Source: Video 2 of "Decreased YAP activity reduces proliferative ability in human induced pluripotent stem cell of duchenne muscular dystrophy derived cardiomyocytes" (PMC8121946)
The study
The authors use cardiomyocytes made from human induced pluripotent stem cells (iPSCs) of a Duchenne muscular dystrophy patient, of a healthy donor, and of a genome-edited patient line, to study the regulator YAP, cell proliferation and the actin cytoskeleton.

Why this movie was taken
It is part of setting up the live actin measurement in control (healthy donor, 201B7 line) cardiomyocytes, with no drug treatment mentioned. Red is LifeAct-TagRFP, which labels filamentous actin. Cardiomyocytes were identified by a troponin T-linked EGFP reporter, which is not visible in the frames shown. Single panel, one cell, confocal imaging begun about 24 h after seeding on a glass-bottom dish; Z slices 1 µm thick. The methods give a 1 min interval; the printed clock (h:min:s) runs from 0:00:00 to about 0:48:30, and the file repeats some frames. Scale bar 10 µm. The supplied file caption gives only the video number; identification rests on numbering and scale bar.

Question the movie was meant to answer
How do actin filaments move in a control cardiomyocyte, and does this movement differ between the cell edge and the cell body?

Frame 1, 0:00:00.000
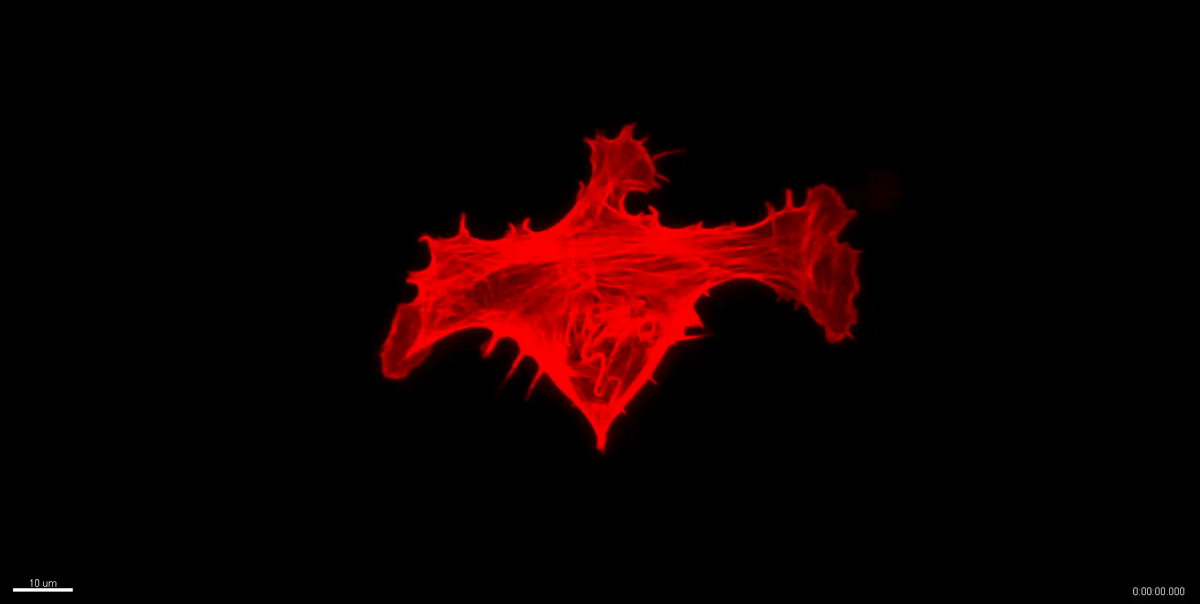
This healthy-donor cardiomyocyte, about a day after seeding, is spread on glass between a few arms that are probably held under tension, with its LifeAct-labelled actin filaments organised differently in the arms and the body. In spreading cells generally, actin polymerises against the membrane at the edge and flows inward, while myosin II pulls filaments into bundles that load integrin adhesions. In other iPSC cardiomyocytes, stress fibres near the edge flow inward and turn into sarcomeres (PMC6307863). The movie asks how fast these filaments move, and whether edge and body differ.

Here, dense parallel bundles run the length of the body into the opposite arms, and thick bundles line the inward-curving margins between arms, the shape expected of a contractile edge hung between adhesions. The arms end in broader, thinner fans with sparse actin, ruffle-like ridges and short spikes, probably the protrusive zones. Finer spikes along the concave margins could be filopodia or retraction fibres left where the edge withdrew. Toward the tapered tip, body filaments are looped and wavy, suggesting slack or buckled bundles under little tension, though dorsal folds could look similar. No regular sarcomere striping is resolved, although robust sarcomeres have been reported by 24 h after plating, so myofibrils are immature here or beyond this resolution. One frame cannot show flow direction or speed.

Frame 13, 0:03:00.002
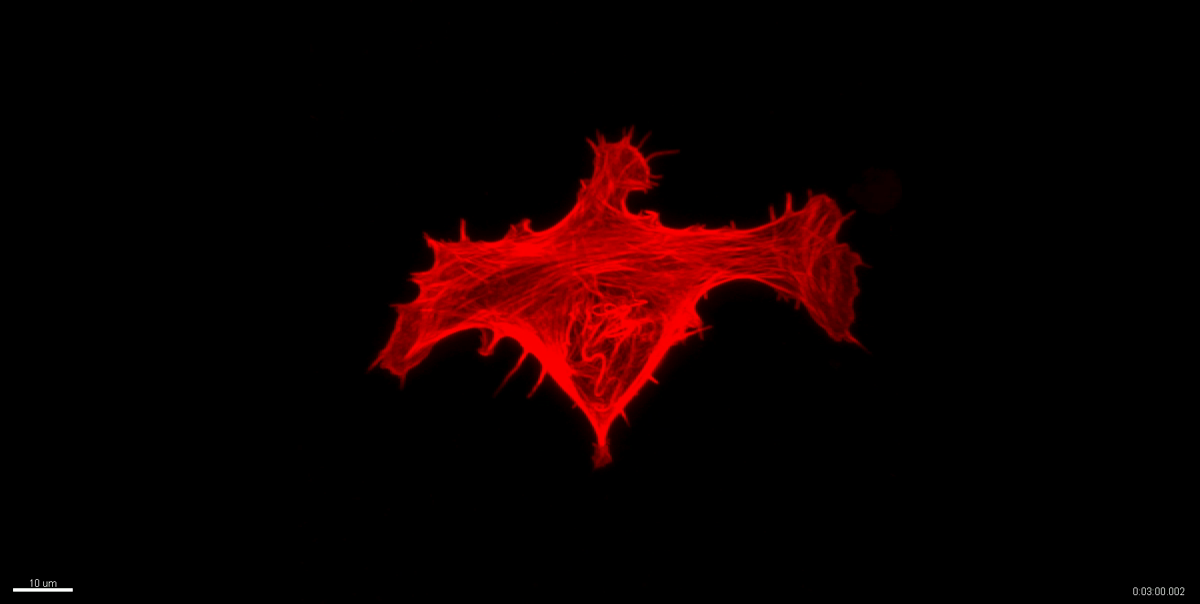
The cardiomyocyte is protruding at its tapered tip while the upper arm draws in and the contractile frame holds, a first sign that edge and body differ. The tip pushes out by about 2.4 µm in three minutes and opens into a small, faint fan in the second half of the interval. The upper arm instead loses about 1 µm along its top and flank. The side arms grow spikes from smoother margins. Because these spikes reach past the earlier outline, they are true outgrowths rather than retraction fibres, probably formin- or Ena/VASP-driven filopodia, with branched Arp2/3 actin perhaps filling the tip's fan.

Filament features near the margins of the upper and side arms already shift inward, at roughly 0.1 µm/min, whereas the body shows no net drift. That inward motion includes the margin's own withdrawal, so it need not be flow of new filaments.

The concave margins and long body bundles barely shift, as expected if adhesions hold the tension steady. The looped filaments also keep their shape, which favours stable, slack bundles over dorsal folds, since ruffles usually remodel within minutes. The overall LifeAct dimming is probably bleaching, and the first view is softened by the video file, so the sharper bundles need not mean remodelling.

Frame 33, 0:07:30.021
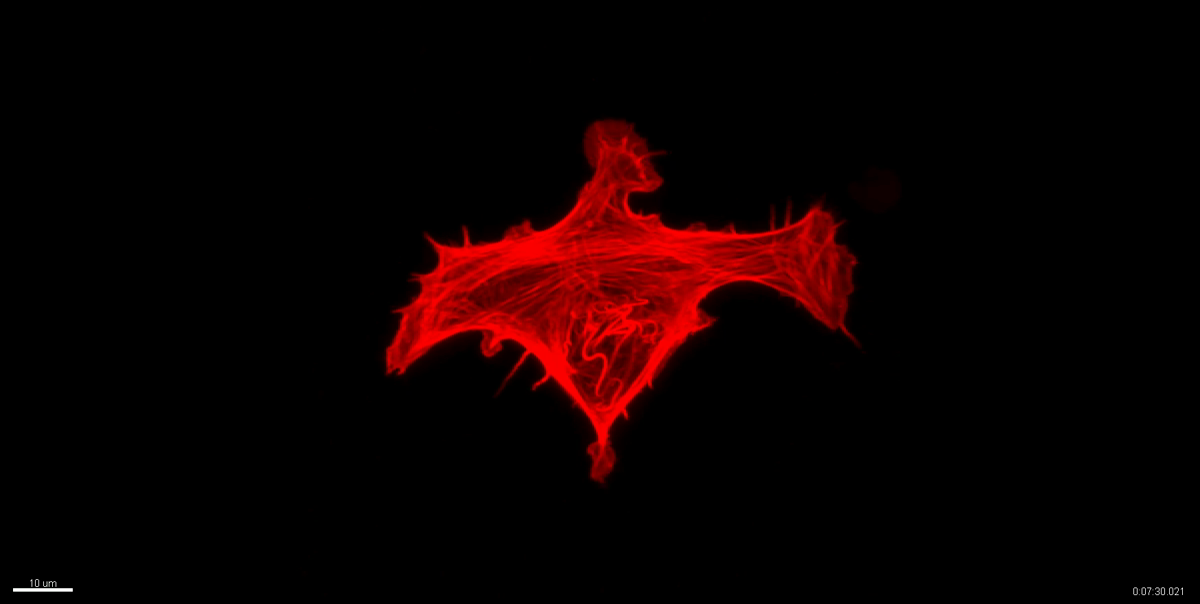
The cardiomyocyte is now redistributing its edges, extending the upper arm and tapered tip while the two side arms pull in. Between about 4:30 and 7:30, the upper arm pushes out a thin, rounded sheet that advances about 3 µm beyond the margin between its spikes and engulfs their bases. Its even, weak LifeAct signal suggests a lamellipodium of Arp2/3-branched actin, probably using the filopodia as scaffolds. A bleb is less likely, since blebs usually swell within seconds. The tapered tip gains another 2–3 µm and widens.

The left arm's end withdraws by about 1–1.5 µm and takes back the two spikes it had just put out, leaving a blunter, brighter edge. The right fan narrows by about 2–3 µm as its actin looks more bundled. Myosin contraction outpacing polymerisation, with weakened adhesions, would explain this, though neither is labelled.

LifeAct features inside the right fan move inward at about 0.2 µm/min and those at the left end at about 0.1 µm/min, so filaments there travel with or faster than the withdrawing edge. The body bundles, concave margins and looped filaments stay nearly in place with no net drift, strengthening the edge–body contrast.

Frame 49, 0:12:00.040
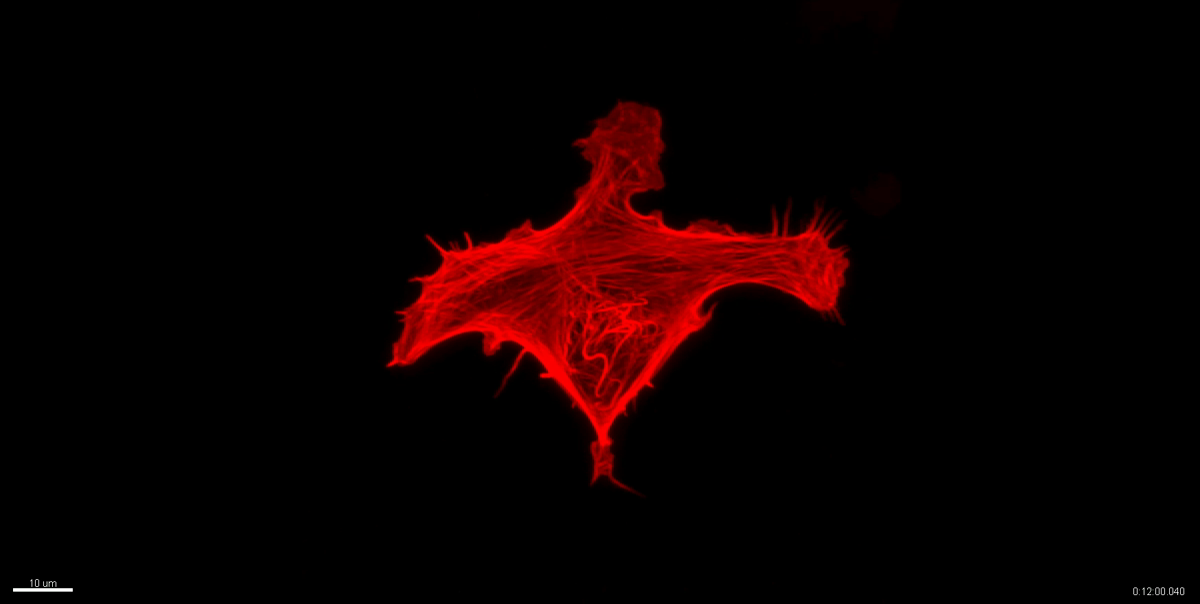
The cardiomyocyte keeps moving its protrusive activity between arms, and the upper arm is now steering its sheet. By 9:00 the sheet has spread over the flanking spike. By 10:30 its smooth rounded lobe has collapsed to a ragged, pointed margin while the other side and top advance, about 3 µm outward overall by 12:00. Ridges and puncta appear inside, probably branched actin ruffling and condensing, which further disfavours a bleb. Where they can be followed, these features slip inward at roughly 0.1 µm/min while the edge advances, as in retrograde flow.

The right arm's fan compacts, with both corners drawing in about 3 µm and its filaments moving inward at about 0.3 µm/min, the fastest coordinated movement so far. New spikes at its upper corner reach roughly to the former outline, so many are probably retraction fibres, still tethered to glass as the membrane withdraws, although filopodia could be mixed in. At the tapered tip, by contrast, a short thread appears at 9:00, reaches about 6 µm beyond the fan by 10:30 and then swings sideways, as a growing filopodium would.

The body bundles and looped filaments hold position, so remodelling remains concentrated at the arm ends.

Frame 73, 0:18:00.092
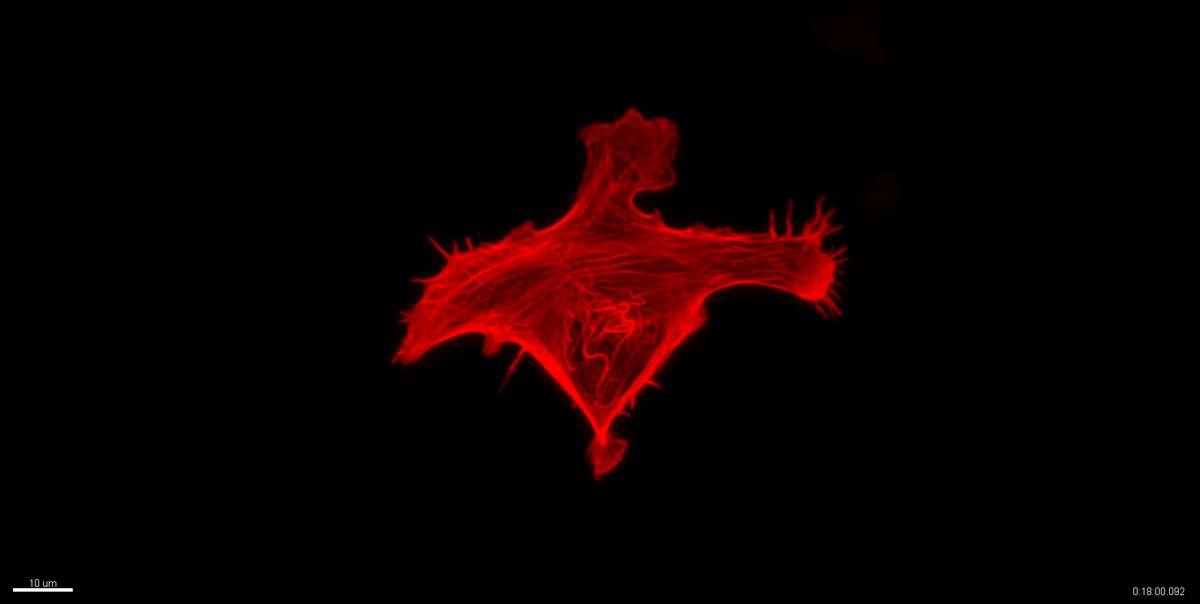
The cardiomyocyte now splits its arms between spreading and compaction. The upper arm's sheet stops advancing outward, its top settling back about 1 µm, and instead spreads sideways: its outer part widens on both sides, by 4–5 µm in all, while its lower part gains only about 1 µm. Its weak, fairly even LifeAct signal and folded margin fit a lamellipodium whose Arp2/3-driven growth has shifted to another stretch of edge. Filament features behind the margin move inward at about 0.12 µm/min while those at the arm's base stay still. With an edge that is nearly level, this means new actin is probably added at the rim about as fast as it is drawn back.

The right arm withdraws about 1.5–2 µm, and its fan condenses into a bright, rounded cap. Radiating spikes are left reaching close to the old outline, strengthening the retraction-fibre reading there. Myosin probably gathers actin faster than new filaments extend the edge, though membrane folding could also brighten the cap.

At the tapered tip a second thread appears at 13:30, both threads sweep sideways by 15:00, and they fold into the fan's flank by 16:30, a turnover expected of filopodia. The fan shortens by about 1–1.5 µm and widens, and bright bars within it move inward at about 0.2 µm/min.

The main body bundles and looped filaments shift by only hundredths of a micrometre per minute, so edge and body differ in filament movement as well as outline.

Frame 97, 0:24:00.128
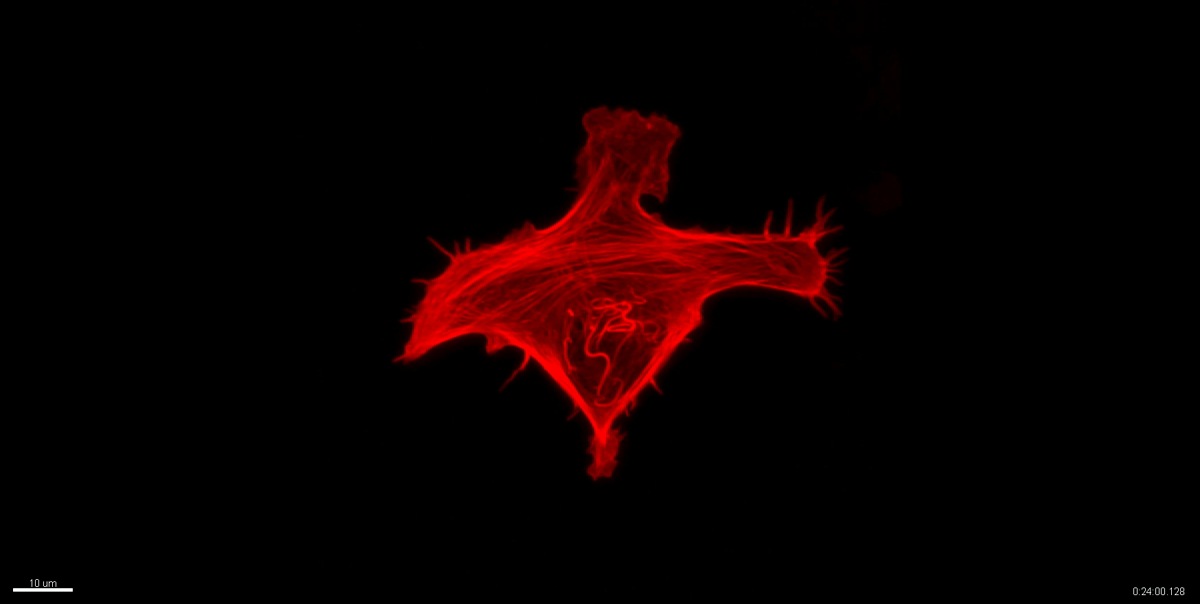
The cardiomyocyte is dismantling the actin cap on its right arm while the upper sheet reworks its margin with little outward gain. The arm's edge withdraws about 1.5 µm and the cap fades through the interval to a thin rim, losing about a third of its signal relative to the arm. Spikes stay anchored near the old outline, lengthening as the edge leaves them, which further supports retraction fibres. Cap filaments probably depolymerise or are drawn into the arm's bundles; a flattened membrane fold could also dim it.

The upper sheet's pointed top becomes broad and scalloped, and its lobe beside the concave margin is reshaped into a narrow downward point. This fits local cycles of Arp2/3-driven extension and withdrawal, and behind the margin filament features keep moving inward at about 0.1 µm/min. The tapered tip's fan narrows slightly without lengthening, although bands within it flow inward at close to 0.2 µm/min, so growth at its rim is probably offset by rearward movement.

In the body, the fine mesh around the loops thins more than the general dimming would explain, while the loops keep their shape and the long bundles stand out. Weak filaments may be turning over or merging, though focus could contribute. The body is therefore slower than the edge, not necessarily static.

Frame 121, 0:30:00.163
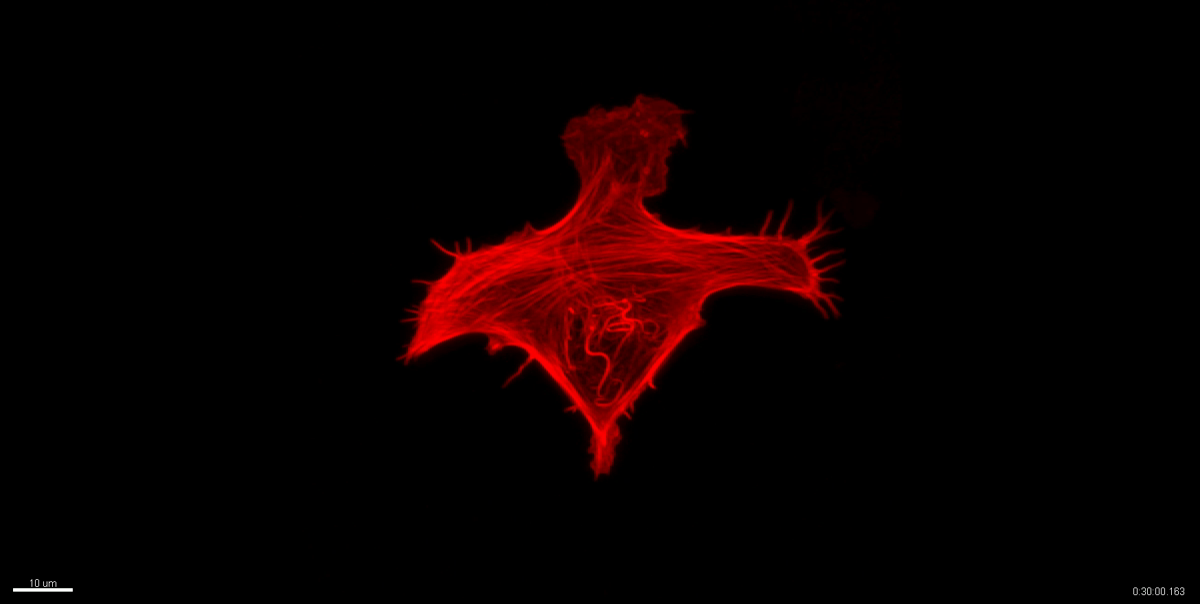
The cardiomyocyte renews spreading at its upper arm while the right arm keeps withdrawing, so protrusion is again biased to one end. The sheet's outer edge advances about 2 µm and its outer corners flare sideways, together widening it by about 4 µm, mostly by 27:00, and ending in small points. The growth is probably Arp2/3-driven, with short filopodia-like bundles at the corners. Behind the margin, filament features move inward at about 0.15 µm/min, so the edge gains ground although its actin is being drawn back. The downward point beside the concave margin rounds into a blunt lobe, largely closing the notch there, after 27:00.

The right arm's edge draws back another 1–2 µm. Its spikes lengthen at their bases while their tips drift in by well under 1 µm, as expected of retraction fibres held by residual adhesions. The tapered tip's fan keeps its length but slims into a brighter core, probably as sparse actin is bundled or its flanks withdraw.

The long bundles and loops hold their course, with net drift of only a few hundredths of a micrometre per minute, while fine filaments crossing the bundles become clearer, perhaps through slow remodelling or a small focus shift.

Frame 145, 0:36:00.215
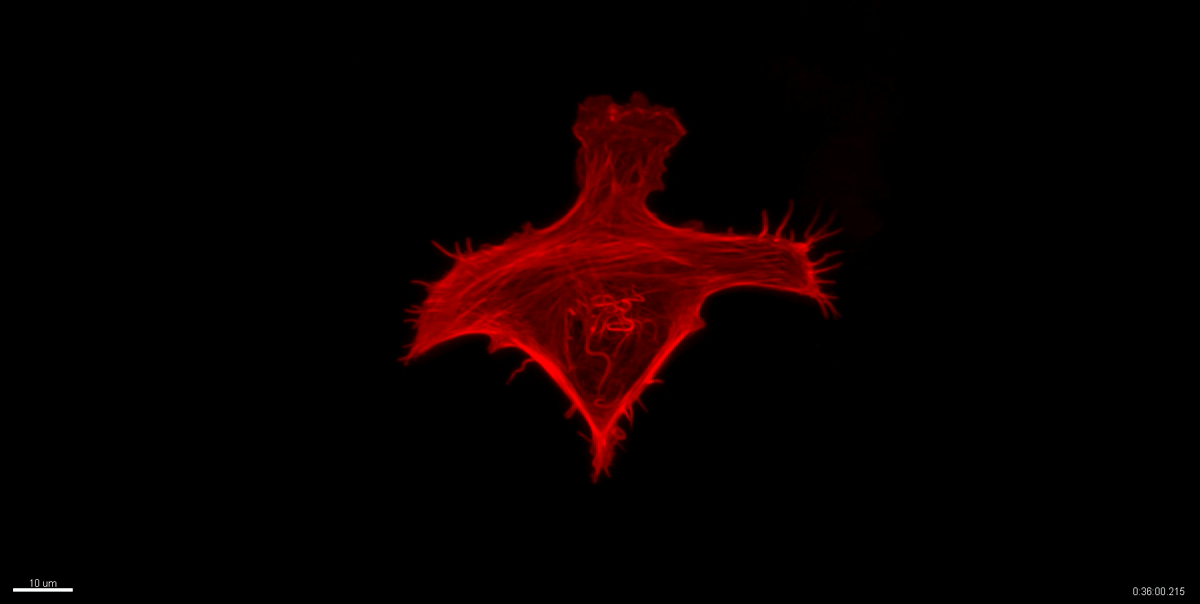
The cardiomyocyte is now reworking its upper sheet in place rather than gaining ground. The points on the flared corners retract by 31:30, but the sheet stays broad until about 33:00 and ends 1–2 µm narrower. Its front meanwhile slips back about 1 µm by 33:00 and then regains it between 34:30 and 36:00 as small rounded lobes that project beyond a brighter transverse band of LifeAct, while its flank nearer the body bulges slightly. Filament features behind the front move inward at about 0.14 µm/min throughout. Probably branched actin drives each new lobe while older filaments condense behind it, perhaps into an arc that myosin pulls rearward; a ruffle could look similar.

The right arm's withdrawal stops, its edge straightening between spikes that persist, as if residual adhesions now balance contraction. The tapered tip holds its length but puts out a small side knob by 31:30.

The long bundles and loops keep their courses. Between 34:30 and 36:00 the crossing filaments and parts of the loops fade together as the whole cell dims, so a focus shift is as likely as disassembly, which weakens the earlier suggestion of slow remodelling there.

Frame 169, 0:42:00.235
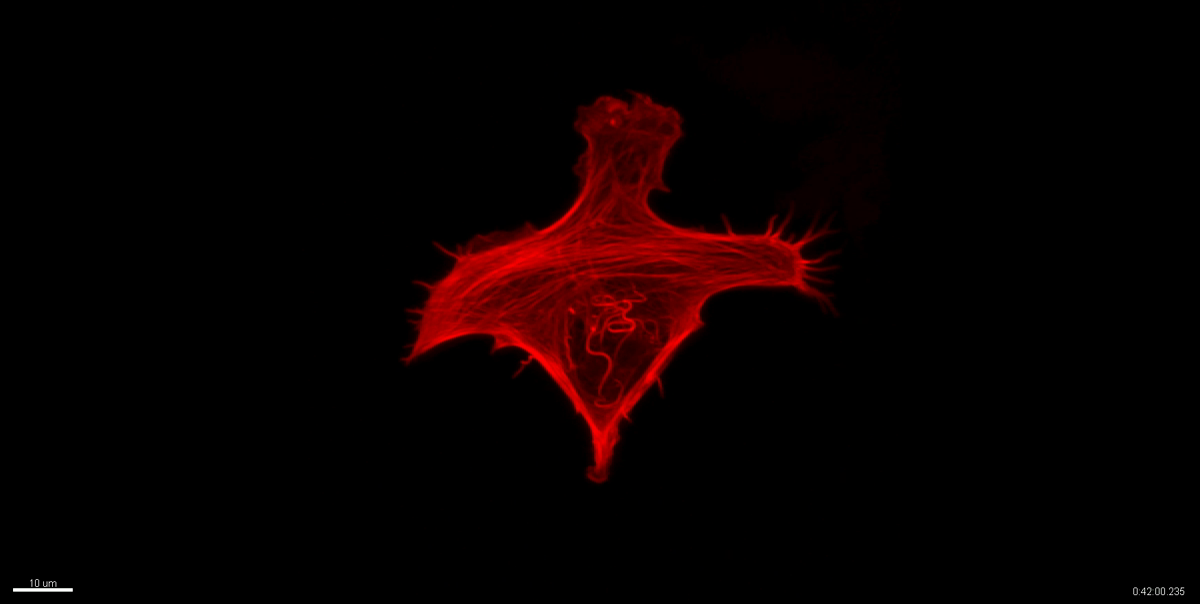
The cardiomyocyte is ruffling its upper sheet without gaining ground, while the right arm resumes withdrawing. A notch divides the sheet's front into two lobes by 39:00; they keep changing shape as the outer limit stays nearly level and the pointed corner rounds off. The transverse LifeAct band persists across their base for minutes, which favours a condensed arc over a passing ruffle. Filament features there still creep inward, but more slowly, at about 0.08 µm/min. Branched actin is probably rebuilding the lobes, balanced by rearward pull or folding.

The right arm's edge draws back about 2 µm, fastest between 37:30 and 40:30, and its corners round in between anchored spikes, so the earlier balance was only a pause. A faint sheet appears along the left arm's upper margin by 40:30, showing that protrusion can also restart beside a bundled edge. The tapered tip sheds its side knob and flank spikes, then forms a small terminal knob by 42:00.

The loops look crisp again in their old shapes, supporting a focus shift rather than disassembly in their earlier fading. The long bundles also hold their course.

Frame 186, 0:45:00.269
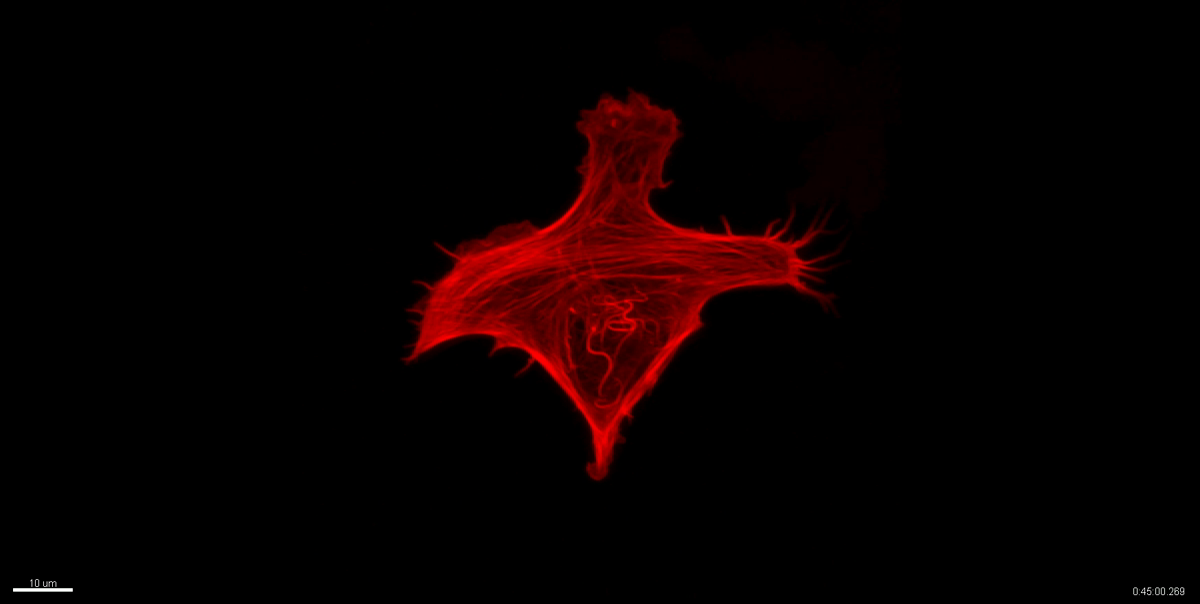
The cardiomyocyte keeps remodelling its rim over a steady bundle framework. In the upper sheet, the notch between the two lobes breaks up into a finely scalloped, jagged front, mostly after 43:30, while the outer limit barely moves. Many small patches of branched actin probably now push and fold independently, with gains offset by rearward movement, seen as inward creep of about 0.07 µm/min behind the front.

The sheet along the left arm's upper margin persists but does not grow: it shrinks near the arm's end and bulges closer to the upper arm, so the weak protrusion is travelling along the margin. The right arm's end withdraws by roughly another 1 µm, leaving its anchored spikes longer at their bases, again as retraction fibres would behave. One short spike on the concave margin toward the tapered tip disappears into the edge by 45:00, so at least some of these are short-lived. The tip keeps its terminal knob without lengthening.

The loops and long bundles retain their courses, consistent with a slower body, although filaments could still exchange subunits or slide within bundles unseen.

